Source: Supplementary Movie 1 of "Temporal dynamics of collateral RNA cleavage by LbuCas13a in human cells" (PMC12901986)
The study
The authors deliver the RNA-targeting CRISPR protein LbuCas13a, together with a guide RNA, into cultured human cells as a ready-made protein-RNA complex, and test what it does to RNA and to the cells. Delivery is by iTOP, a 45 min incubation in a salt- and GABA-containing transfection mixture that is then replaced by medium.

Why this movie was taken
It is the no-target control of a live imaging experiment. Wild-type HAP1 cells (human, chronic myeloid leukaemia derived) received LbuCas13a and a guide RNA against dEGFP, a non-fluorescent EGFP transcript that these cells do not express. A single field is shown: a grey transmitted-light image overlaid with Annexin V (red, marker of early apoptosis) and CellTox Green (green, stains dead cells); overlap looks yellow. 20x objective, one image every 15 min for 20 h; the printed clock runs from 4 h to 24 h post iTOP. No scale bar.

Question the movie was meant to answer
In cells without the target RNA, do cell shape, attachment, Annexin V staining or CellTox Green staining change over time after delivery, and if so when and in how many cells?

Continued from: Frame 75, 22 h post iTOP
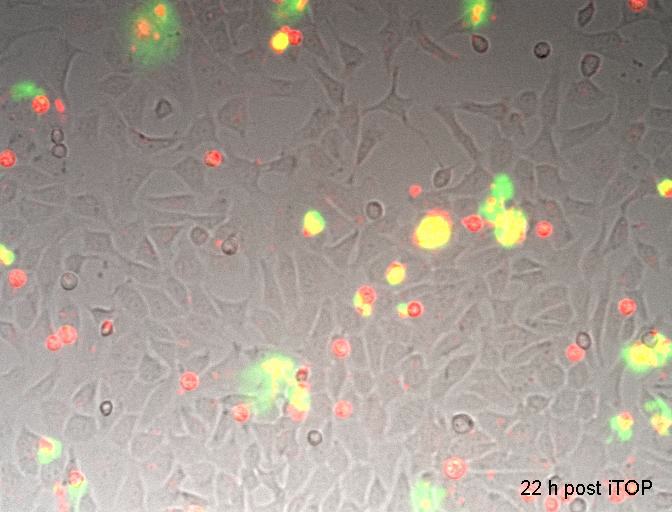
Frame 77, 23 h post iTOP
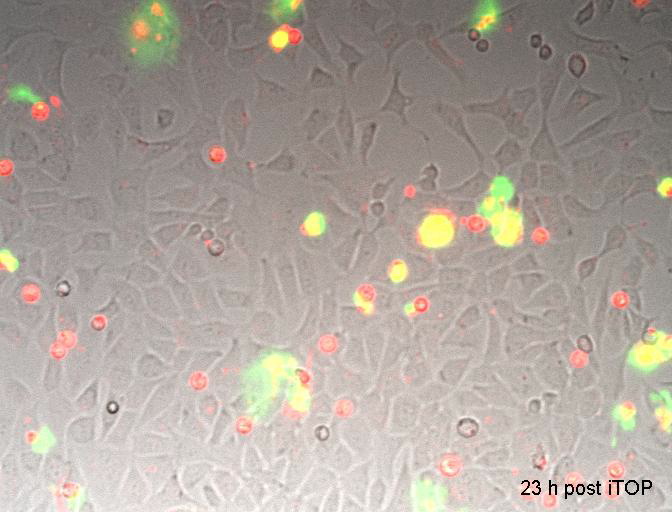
The HAP1 cells that had recently rounded now complete mitosis, with at least five divisions visible across about 30 min. Two cells at the upper right, one in the central gap, one above the double-positive clusters and one at the left each become paired small bodies. Those above the clusters split within about 15 min and are already losing their round shape. This confirms the mitotic reading of the rounding seen earlier, and the upper-left daughters have flattened into the layer.

The left-hand cell that fragmented finishes contracting into a smooth Annexin V-positive sphere, still sealed against CellTox. Above it, a round unlabelled cell shrinks and turns refractile within about 15 min, which may precede apoptosis. At the lower right, a dark, irregular body with Annexin V specks appears, probably one new death.

I see no clear new CellTox entry. The long-delayed right-hand cell remains undivided and unlabelled, as do those below the hazy patch and left of centre and a large one at the lower right that rounded more than an hour ago. So failed or delayed mitosis, or weak attachment, affects a minority of cells while neighbours divide normally, as expected with Cas13a idle; delivery stress remains possible.

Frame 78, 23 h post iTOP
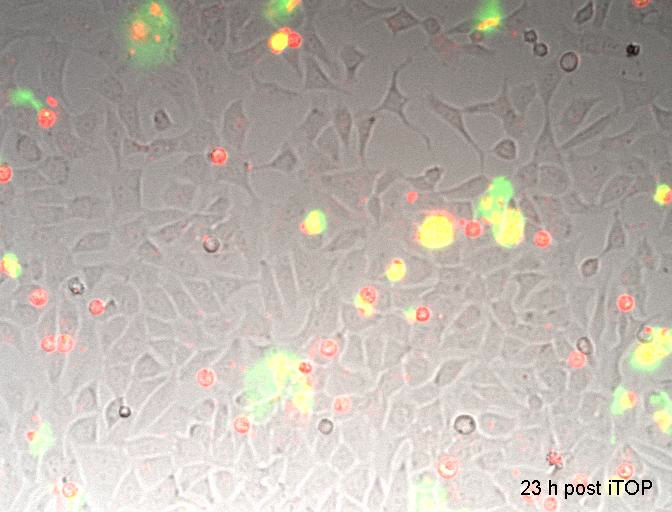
The HAP1 daughters from the recent wave of divisions mostly re-attach and spread, while one suspected death is confirmed. The pair beneath the upper-right CellTox-positive body, the central-gap pair and a small lower-right pair lose their round outlines and merge into the flat layer. The neighbouring upper-right pair stays round, so daughters re-adhere at different speeds. The oval cell beside that pair becomes rounder, probably entering mitosis.

The dark, irregular body at lower right now carries much more Annexin V without CellTox, supporting early apoptosis. The refractile left-hand cell turns dark and lobed but remains unlabelled, so it may be dying before detectable phosphatidylserine exposure. A compact, dark body newly visible at the upper right is also unlabelled; it could be a contracting cell or drifting debris.

I see no clear new CellTox entry. The delayed right-hand cell remains undivided. Nearly a day after delivery, most cells remain attached and unlabelled, consistent with idle Cas13a.

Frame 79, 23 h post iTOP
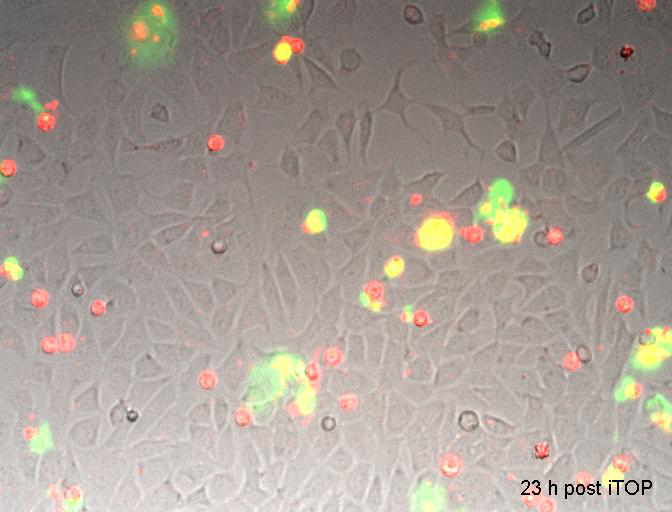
The HAP1 population carries on with slow, scattered apoptosis and mitotic turnover. The compact, dark body at the upper right now binds Annexin V without CellTox, favouring a contracting apoptotic cell over drifting debris. The dark lower-right cell stays Annexin V-positive and sealed. The lobed left-hand cell shrinks into a small, smoother body but remains unlabelled, so it may be dying with phosphatidylserine exposure still undetectable.

The lagging upper-right daughters lose their round outlines and become elongated, joined bodies, consistent with delayed re-spreading. The oval cell beside them, which I read as probably entering mitosis, is now flatter and teardrop-shaped with no visible division, which weakens that reading; brief rounding or a missed division is possible. New unlabelled rounding beside the Annexin V sphere right of the double-positive clusters, and at the top, probably marks further mitotic entry.

One new leakage is clear: among older Annexin V-positive bodies at the lower right, partly behind the printed clock, a body becomes strongly CellTox-positive within about 15 min. The delayed right-hand cell remains undivided, and most cells stay attached, as expected without Cas13a activation.

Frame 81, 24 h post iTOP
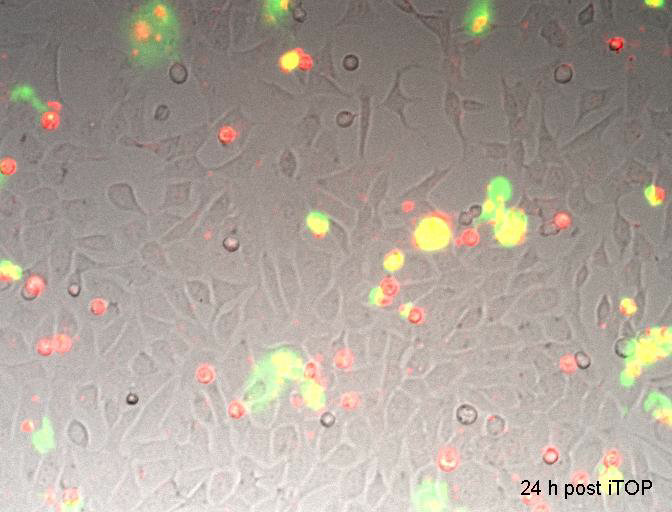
The HAP1 population ends the movie still dividing, with two older deaths passing into late apoptosis. The right-hand Annexin V-only sphere above the edge cluster gains strong CellTox within the last 15 min; it is the cell that blebbed and bound Annexin V at about 6.5 h, so its membrane held for roughly 17 h. One at the top-right edge, labelled at about 14.5 h, gains CellTox some 15 min earlier. The dark lower-right cell becomes a smooth Annexin V-positive sphere, still sealed.

The round top cell and an oval right-hand cell each split and begin re-spreading. Between the double-positive clusters, a newly rounded cell divides within about 15 min. Several others round up unlabelled; one near the centre keeps a thin strand to its neighbour, probably a retraction fibre marking mitotic entry. The upper-right oval cell now rounds fully, reviving the mitotic reading I had weakened.

The delayed right-hand cell, the round cells below the hazy patch, left of centre and at the lower right, and the shrunken left-hand one remain without clear labelling, their fates open. I see no clear new Annexin V onset. By 24 h, scattered death has not become widespread detachment, consistent with idle Cas13a, though delivery stress cannot be excluded.

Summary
Cas13a's RNase site normally stays inactive until its guide pairs with a matching transcript. These HAP1 cells lack dEGFP RNA, so the complex should stay idle, although the movie measures neither delivery nor RNase activity. At 4 h most cells are flat, attached and unlabelled, among roughly fifteen bodies already dead or dying. From about 5 to 24 h, I noted well over thirty divisions: cells round, split and usually re-spread within about 30–45 min, with bursts near 5–6, 16 and 22–23 h. A minority stay round for hours.

Alongside this, scattered cells die, with small rises near 10 h and from about 16 to 19 h. Typically they contract and bleb, bind Annexin V within 15–45 min as phosphatidylserine is exposed, then become smooth spheres. CellTox entry follows only once the membrane fails, from about an hour to about 17 h later. Corpses are not visibly cleared, so labelled bodies accumulate to about 40 by 24 h, while most cells remain attached.

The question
Partly answered. Most cells keep their shape and attachment; their rounding is mostly mitotic and reversible. Annexin V newly labels roughly 30–35 cells between 5 and 24 h, without a synchronous wave, and only about a third clearly gain CellTox. These are approximate counts: bodies fragment, drift and overlap. The 4 and 24 h frames show the net increase, 8 and 16 h its gradual course, and 22 h death among rounding cells.

The movie therefore shows no population-wide death without target, but not zero toxicity. In the paper's companion film of target-expressing cells, labelled bodies rise from about 15 to about 70 in the same time and most cells contract, so the target makes a clear difference between these two fields. With one field, no untreated or iTOP-only comparison, and nothing before 4 h, this movie cannot separate ordinary turnover from delivery stress.

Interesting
1. Membrane leakage follows phosphatidylserine exposure after very variable delays: about 3.5 h in one lower-left cell, 6 h at the left edge, over 13 h in another lower-left cell and about 17 h at the right. Cells may differ in lytic proteins such as GSDME. NINJ1 is a weaker candidate here: in mouse fibroblasts undergoing secondary necrosis its loss reduced release of a large protein but not entry of a DNA dye (PMC10657445). Variation is fairly certain; mechanism is a guess. Test by single-cell tracking with GSDME and NINJ1 loss.

2. Prolonged rounding has different outcomes. One cell round from 4 h to 9.5 h then died; one round from 4 h to 8.5 h, and another from about 16 to 20.5 h, flattened without visible division; a right-hand cell stays round from about 16 to 24 h and two others from about 18 h. This could reflect spindle-checkpoint arrest ending in death or slippage, perhaps from chromosome errors, or simply weak attachment. Confidence is moderate that these cells are abnormal, low for the cause. Test with H2B and tubulin reporters, with and without iTOP.

3. Several deaths occur beside existing corpses, around the central and lower clusters. Dying cells might harm neighbours, or corpses may simply stick together. Confidence is low. Test onset positions against randomised positions, and wash off loose dead cells before filming.

